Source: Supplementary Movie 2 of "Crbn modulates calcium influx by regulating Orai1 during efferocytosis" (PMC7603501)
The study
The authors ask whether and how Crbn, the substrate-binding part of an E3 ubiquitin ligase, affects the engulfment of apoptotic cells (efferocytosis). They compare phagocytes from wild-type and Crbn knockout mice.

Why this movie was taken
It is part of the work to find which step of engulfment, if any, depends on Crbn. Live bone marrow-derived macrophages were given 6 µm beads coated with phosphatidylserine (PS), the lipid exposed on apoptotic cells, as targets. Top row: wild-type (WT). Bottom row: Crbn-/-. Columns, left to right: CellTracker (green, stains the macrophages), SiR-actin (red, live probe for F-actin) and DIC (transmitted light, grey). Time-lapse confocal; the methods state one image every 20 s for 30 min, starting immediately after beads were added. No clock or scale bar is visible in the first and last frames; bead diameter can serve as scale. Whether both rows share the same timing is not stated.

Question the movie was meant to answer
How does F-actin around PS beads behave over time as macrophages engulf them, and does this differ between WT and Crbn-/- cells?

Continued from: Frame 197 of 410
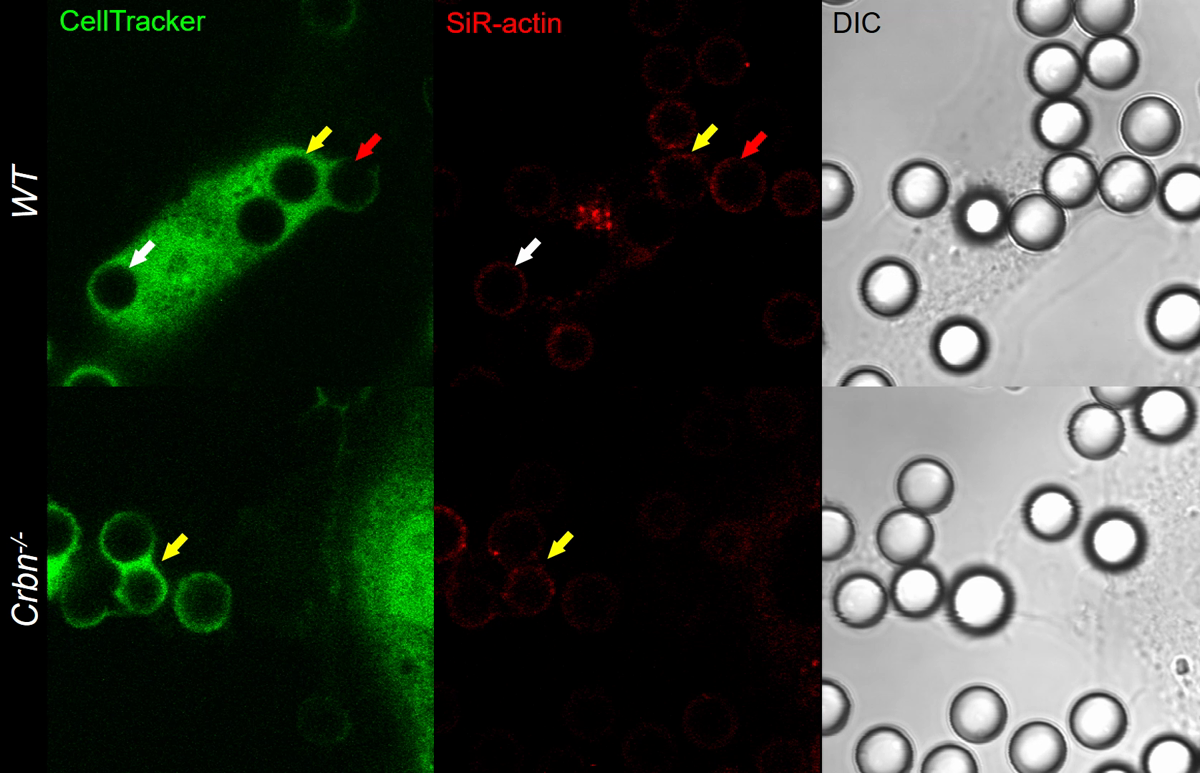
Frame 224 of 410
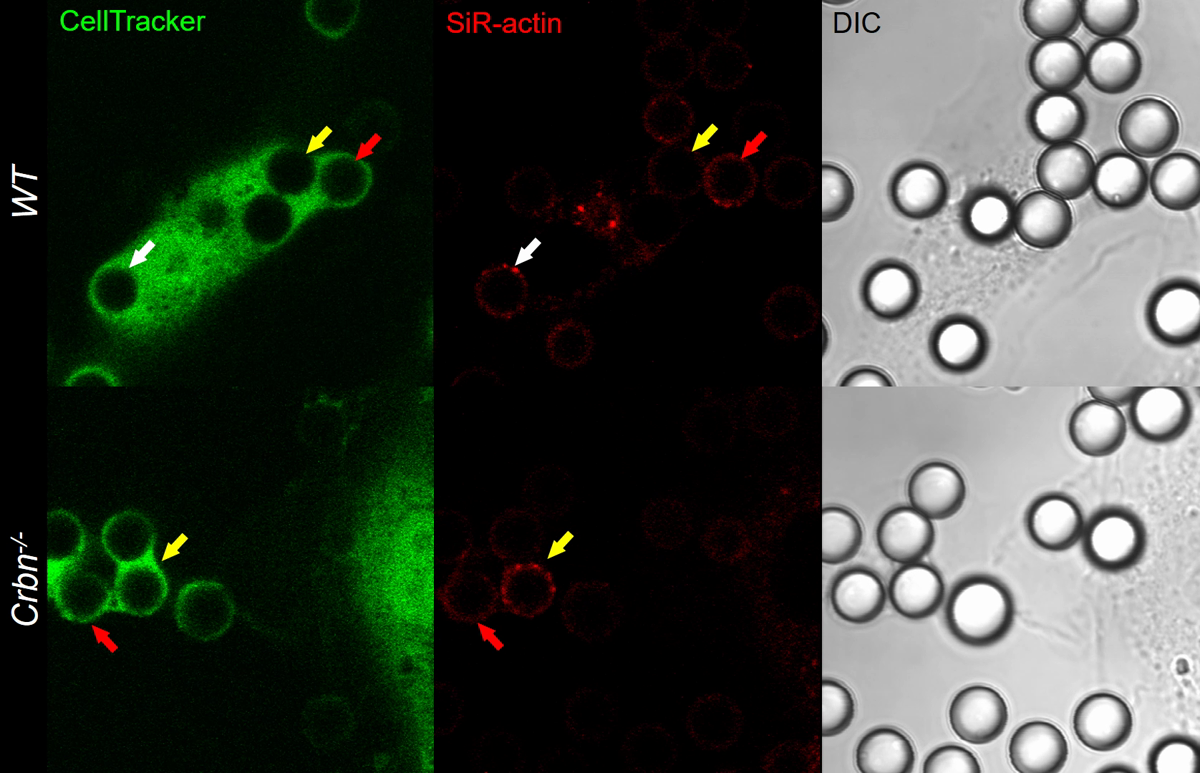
The WT macrophage now hollows out its dorsal cup. Beneath the bead sitting high on the cell, the actin cluster first reaches its peak, then dims sharply and spreads from a compact patch into a looser ring of puncta, while a CellTracker-free hole opens in the cytoplasm there. The bead's underside is probably pressing into the cell as actin leaves the cup base; a curved cup sinking through one plane would also turn a patch into a ring, though the sharp dimming points to real actin loss. The third bead gains a thicker cytoplasmic rim and brighter actin and draws closer to the second, so its cup is advancing, perhaps contracting. The bead at the opposite end regains actin puncta, so its earlier loss was not final.

In the Crbn-/- cluster, the bead at the field edge loses its strong actin ring while keeping cytoplasm around it, consistent with coat removal. The second bead instead brightens steadily into a punctate ring, so its cup is still assembling or unsealed. Beside it, another bead gains a thicker rim and modest actin.

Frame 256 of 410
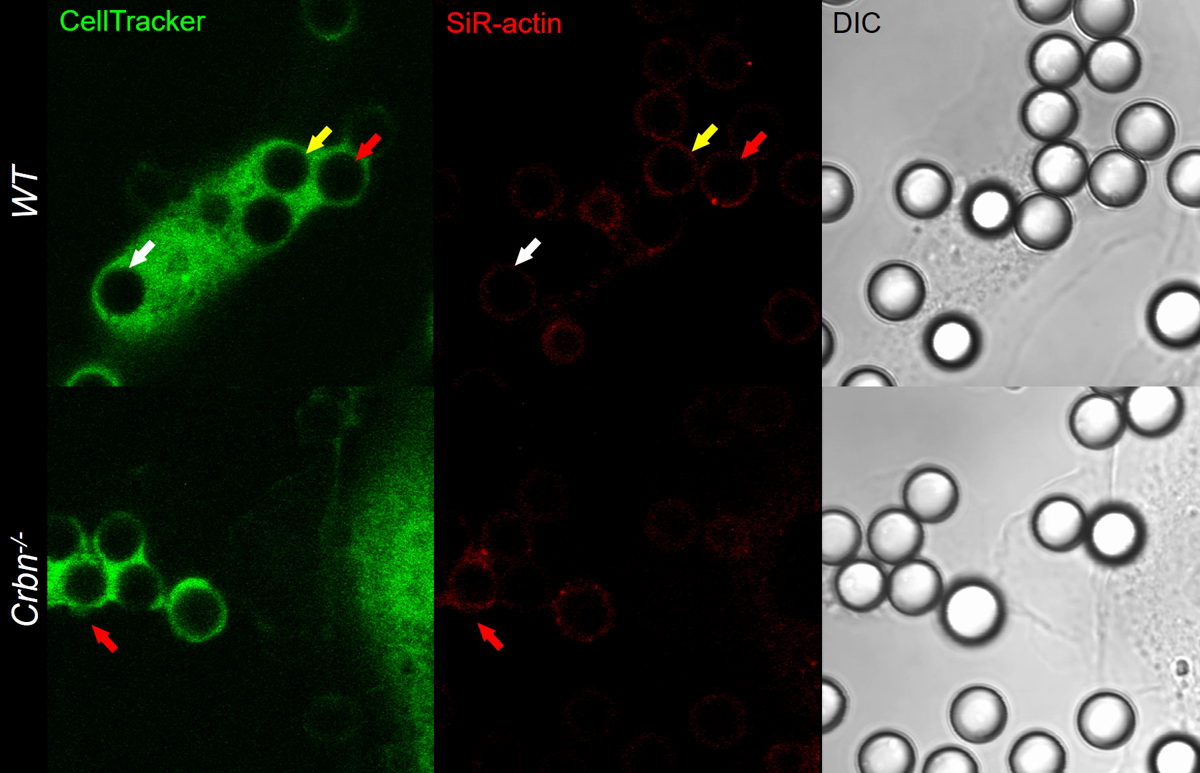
The Crbn-/- macrophage clears actin from one target while building it around the next. The bead with the strong punctate F-actin ring holds it briefly, then loses nearly all of it between two and three acquired images, roughly a minute if playback follows the stated interval, while a thinner CellTracker rim remains. The neighbouring target toward the field edge gains a strong ring that later gathers on one side. The large third bead, wrapped with little actin until now, gains a thicker CellTracker rim and a punctate actin ring, so its cup enters a delayed round of polymerisation rather than starting afresh. Crbn loss therefore permits rapid coat removal here.

The WT macrophage sheds actin from its opposite-end bead and then about half from the third bead, leaving brighter isolated puncta as cytoplasm continues to surround both. Its second phagosome regains a modest actin ring and a thicker rim, its second such return; repeated actin flashes occur on phagosomes, including those holding latex beads, in other work (PMC2920849), though an unsealed cup could do the same. The dorsal cup keeps its actin ring, but ring and cytoplasmic hole both shrink slightly, suggesting that it has stalled or slipped back.

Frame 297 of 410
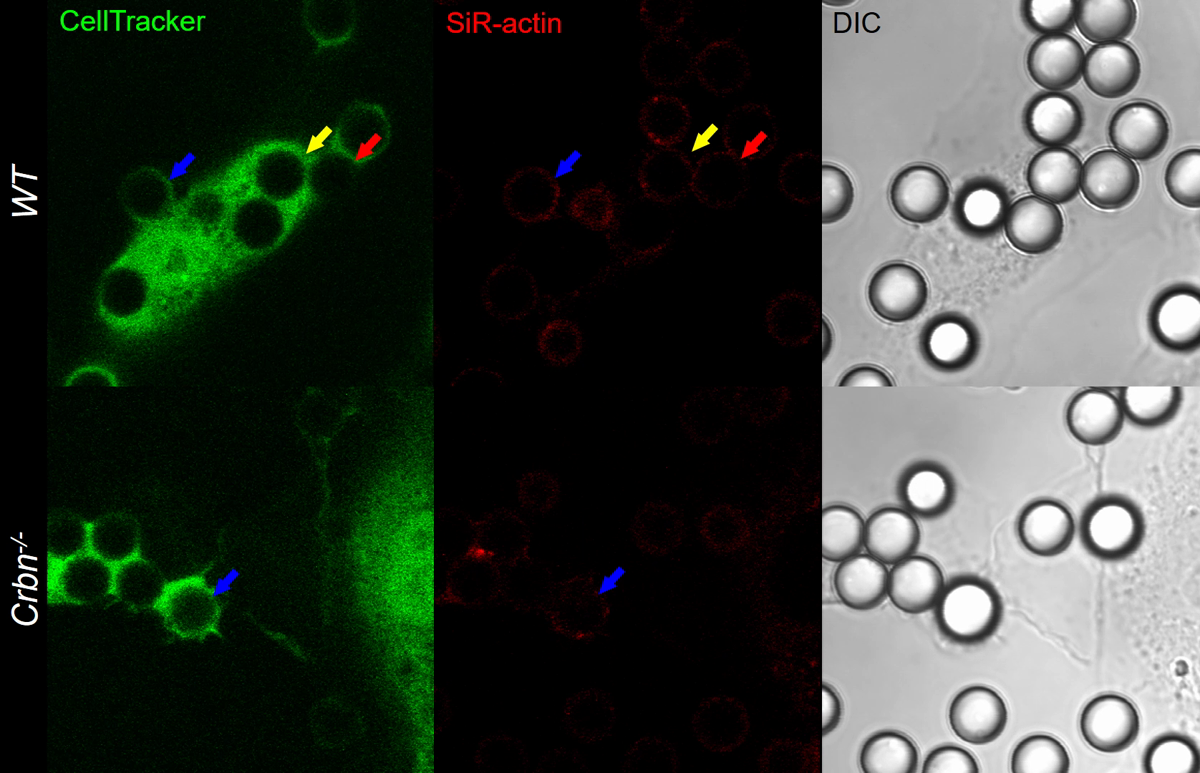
The WT macrophage shifts its reach at the touching row: cytoplasm fades from around the third bead late in the interval, while the next bead outward gains a CellTracker rim, thickest on its far side. The membrane may have slid onward from one target to the next, or thinned out of this plane; either way, earlier actin loss at the third bead does not prove uptake. A bead on the cell's flank gains a faint cytoplasmic rim and a clearer actin ring, probably a new cup. The second phagosome's actin flares into puncta, then drops by more than half within about a minute and a half, supporting transient recoating; the bead lifts a little during the flare, which may add to it. Beneath the dorsal bead, the actin ring narrows and its centre partly fills without returning to the earlier dense patch, so that cup is held up but keeps its actin.

The Crbn-/- macrophage sends short spikes out from the cytoplasm around its outermost bead, then loses most of that bead's punctate actin ring. The spikes are probably filopodia or retraction fibres. Actin leaves the neighbouring ring too, persisting as a bright focus between beads. Crbn loss again permits coat removal, though closure remains unproven. The larger cell's thin processes become visible near other beads.

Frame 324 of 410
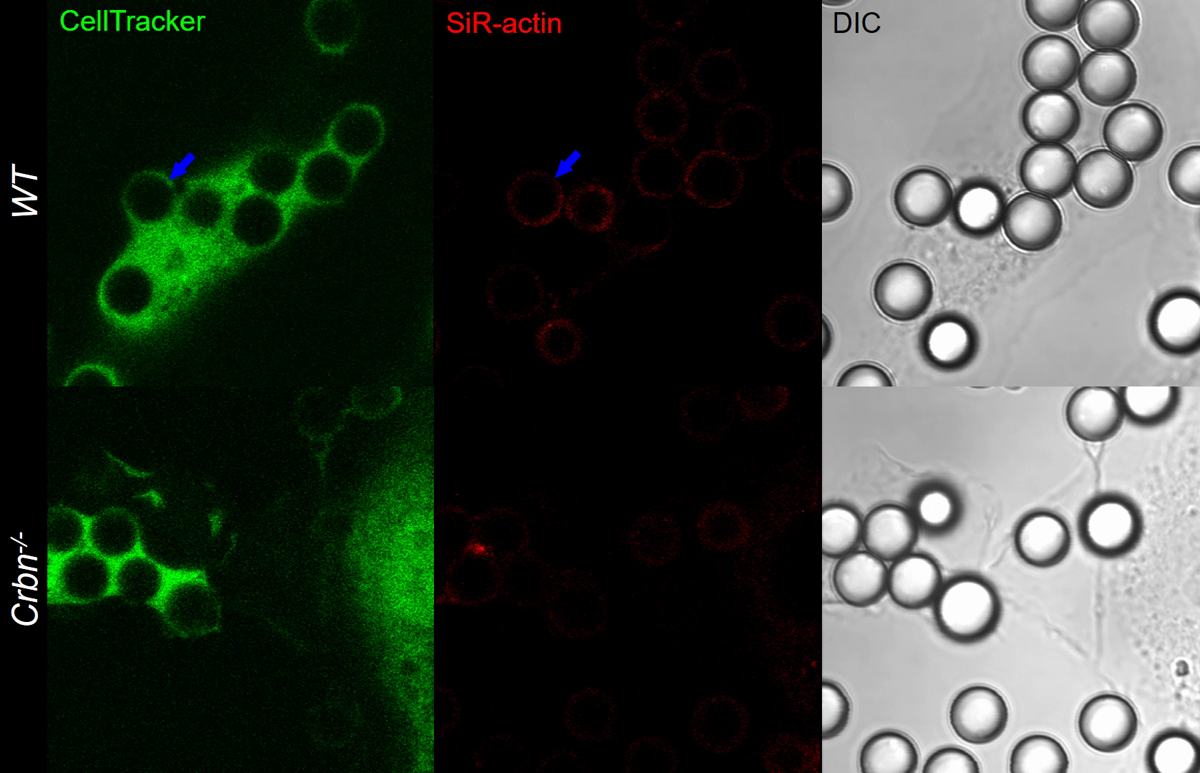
The WT macrophage recommits cytoplasm to its third bead while keeping hold of the outer one. The CellTracker rim returns step by step around the third bead, F-actin brightens there, and both beads move slightly inward. My suggestion that membrane slid from one to the next now looks less likely than temporary thinning or a change of plane. The rim over the second phagosome thins meanwhile, so cytoplasm has probably been redistributed along the row. The flank bead gains a fuller rim and stronger actin as it moves toward the cell, supporting a new cup. Beneath the dorsal bead, the narrowed actin ring widens again and its centre clears around a larger, darker hole, so that cup is probably deepening.

The Crbn-/- macrophage withdraws its spikes, leaving a thin rim and weak actin around the outermost bead. Nearby, curved CellTracker sheets rise around another bead, which lifts further above focus. These are probably lamellar ruffles, but their cell of origin is uncertain and no cup is resolved. The actin focus between the clustered beads persists.

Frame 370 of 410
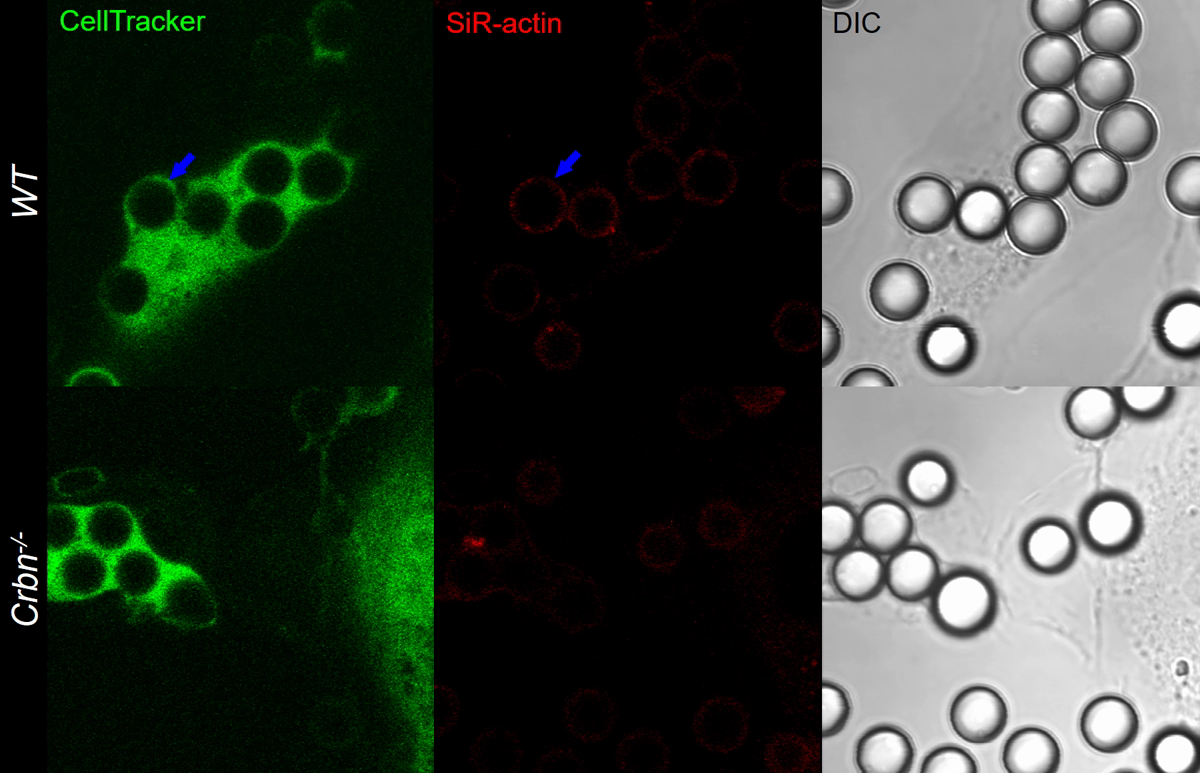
The WT macrophage keeps pulling beads inward as it redistributes cytoplasm among them. Beneath the dorsal bead, the actin ring and cytoplasmic hole widen as the bead settles toward focus; it is probably sinking into a deepening cup. The flank bead keeps strong actin and is drawn flush with the cell edge. Along the row, CellTracker rims thicken around the second and third beads, while the outermost bead loses its rim late in the interval, leaving only a short projection. Its weak SiR-actin ring fades too while the bead itself stays in focus, so that cup was probably withdrawn. Cytoplasm also thins again around the opposite-end bead.

In the Crbn-/- row, the curved sheets withdraw from their bead, which settles and shifts away from the cluster, then lifts again, without a clear cytoplasmic rim. Contact has not yet led to capture, but the bead stays within reach, about one bead-width from its nearest neighbour. One sheet curls into a loop containing no bead, then shrinks: probably a circular ruffle, although macropinocytosis is not shown. The cluster's cytoplasm thickens around its outer target after a brief ruffle, while the actin focus persists. Crbn-deficient cells still remodel membrane vigorously.

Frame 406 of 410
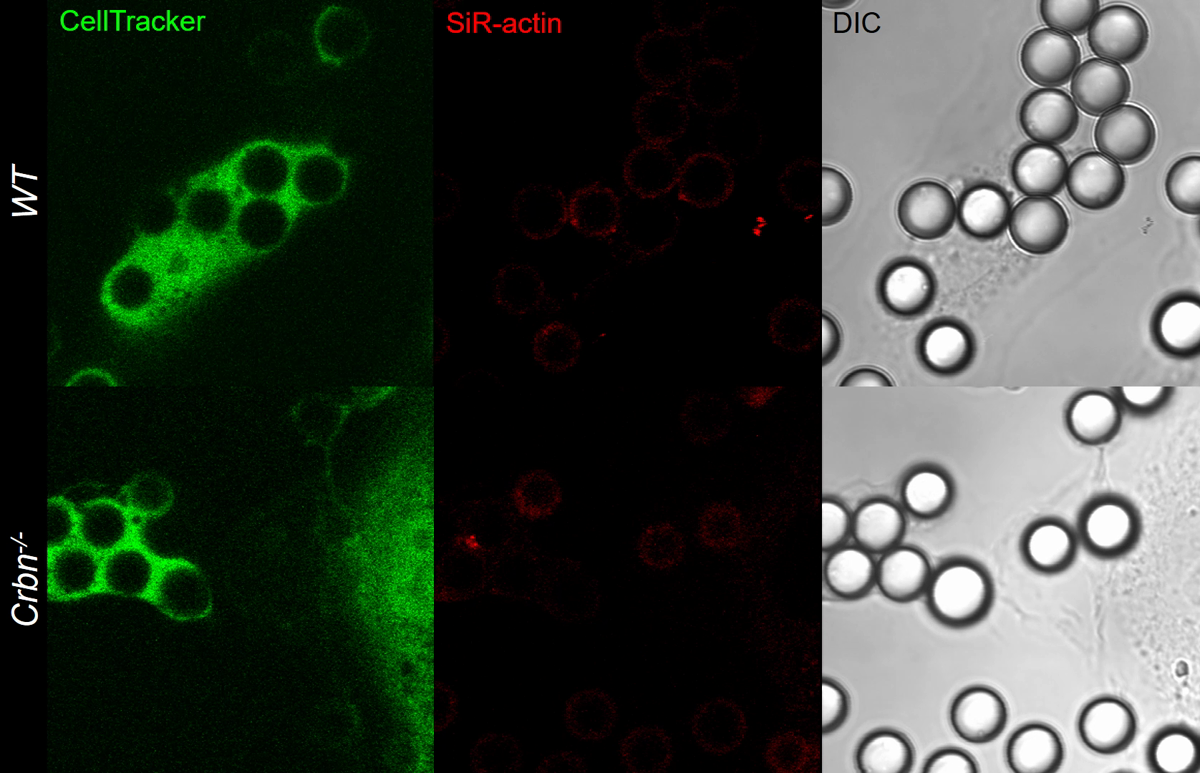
The Crbn-/- macrophage now captures the bead its sheets had left. A short process reaches from the cluster toward it, spreads into a hazy sheet at the contact, and then becomes a thin CellTracker ring joined to the cluster by cytoplasm. SiR-actin brightens unevenly around the bead, most on the cluster-facing side, and the bead edges closer, as expected if polymerisation is driving a new cup. The bead is still above focus, so closure is unseen. The outermost target also moves inward with a fuller rim and little actin.

The WT macrophage loses most F-actin from its flank bead, but the outer cytoplasmic rim fades too while the bead barely moves. Cup withdrawal, or thinning out of plane, is therefore as plausible as coat shedding after uptake. The dorsal cup keeps an actin ring with puncta. Cytoplasm thickens again around the opposite-end bead, which shifts inward with weak actin.

Both genotypes can thus build and clear actin, but two fields cannot compare their rates.

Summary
Macrophages recognise PS and, from other work, use Rac and Arp2/3 to build an actin-driven cup, then switch Rac off and lose the actin as the cup closes (PMC10313764). Minutes below assume that 410 frames span 30 min in both rows; the file holds 90 distinct images, as expected for one every 20 s.

The WT macrophage enclosed its first bead by frame 56 (about 4 min), with F-actin rising at the contact, forming a ring and fading. It repeated this at the touching second bead between frames 79 and 124 (about 6–9 min), though that bead's rim and actin later came and went. Other targets also advanced and retreated: the opposite-end bead repeatedly lost and regained cytoplasm, and the third bead was rewrapped by frame 324. A bead on the dorsal surface drew a burst of actin beneath it by frame 197 (about 14 min) and has cytoplasm around it at the end.

In the Crbn-/- row, a protrusion touched the first bead by frame 56, built a cup around frames 79–106 and had dimmed its actin by frame 147 (about 11 min). A second bead kept strong actin until frame 229 and had lost nearly all by frame 242 (about 18 min). By frame 406 the cell surrounded several clustered beads and was capturing another.

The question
The movie answers this partly. In both genotypes F-actin builds at the bead contact, spreads into a ring with the cytoplasmic rim, and usually fades while cytoplasm remains (WT: frames 56, 79–124; Crbn-/-: frames 88–192, 147–242). Crbn is therefore not strictly required for cup assembly or actin removal.

A difference in rate is not shown. Main actin episodes, timed at half of peak, lasted about 2–4½ min on four WT beads and about 3–6 min on four Crbn-/- beads. The longest two are Crbn-/-, but the ranges overlap and changing bead height distorts them. Each row shows chiefly one engulfing cell, shared timing is unstated, and a single section cannot prove closure. SiR-actin rings also form on beads without visible cytoplasm and brighten with time, which further limits comparison.

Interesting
Both macrophages took touching beads in sequence. In WT, a flap left on the first bead lengthened toward the second (frames 56–88). One cup may seed the next; I am moderately confident, since beads also drift. Presenting touching versus separated beads, with fast 3D membrane imaging, would test this.

F-actin returned twice to the second WT phagosome: at frames 165–192, just after its outer cytoplasmic rim had thinned, and at frames 251–297, when it flared into puncta and dimmed. The first return suggests an unsealed cup being rewrapped. The second, under an intact rim, could be transient recoating, as in actin flashes on phagosomes (PMC2920849), but the bead also lifted slightly; confidence is low to moderate. A membrane-impermeant dye reporting bead access, imaged in 3D with an actin probe, would separate these.

Beneath the dorsal WT bead, actin appeared only about 6 min after landing, peaked as a dense cluster of puncta (frames 201–211), then opened into a ring that narrowed from about 2.1 to 1.7 µm in radius by frames 265–290 and widened to about 2.6 µm by frame 370, the cytoplasmic hole following it. The cup may advance, slip back and advance again, probably through podosome-like structures like those seen in other phagocytic cups (PMC8585483), although a bead bobbing through one plane would look similar. Confidence is moderate for the pattern and low for the structures. Imaging vinculin with actin in 3D, with acute Arp2/3 or myosin II inhibition, would test this.

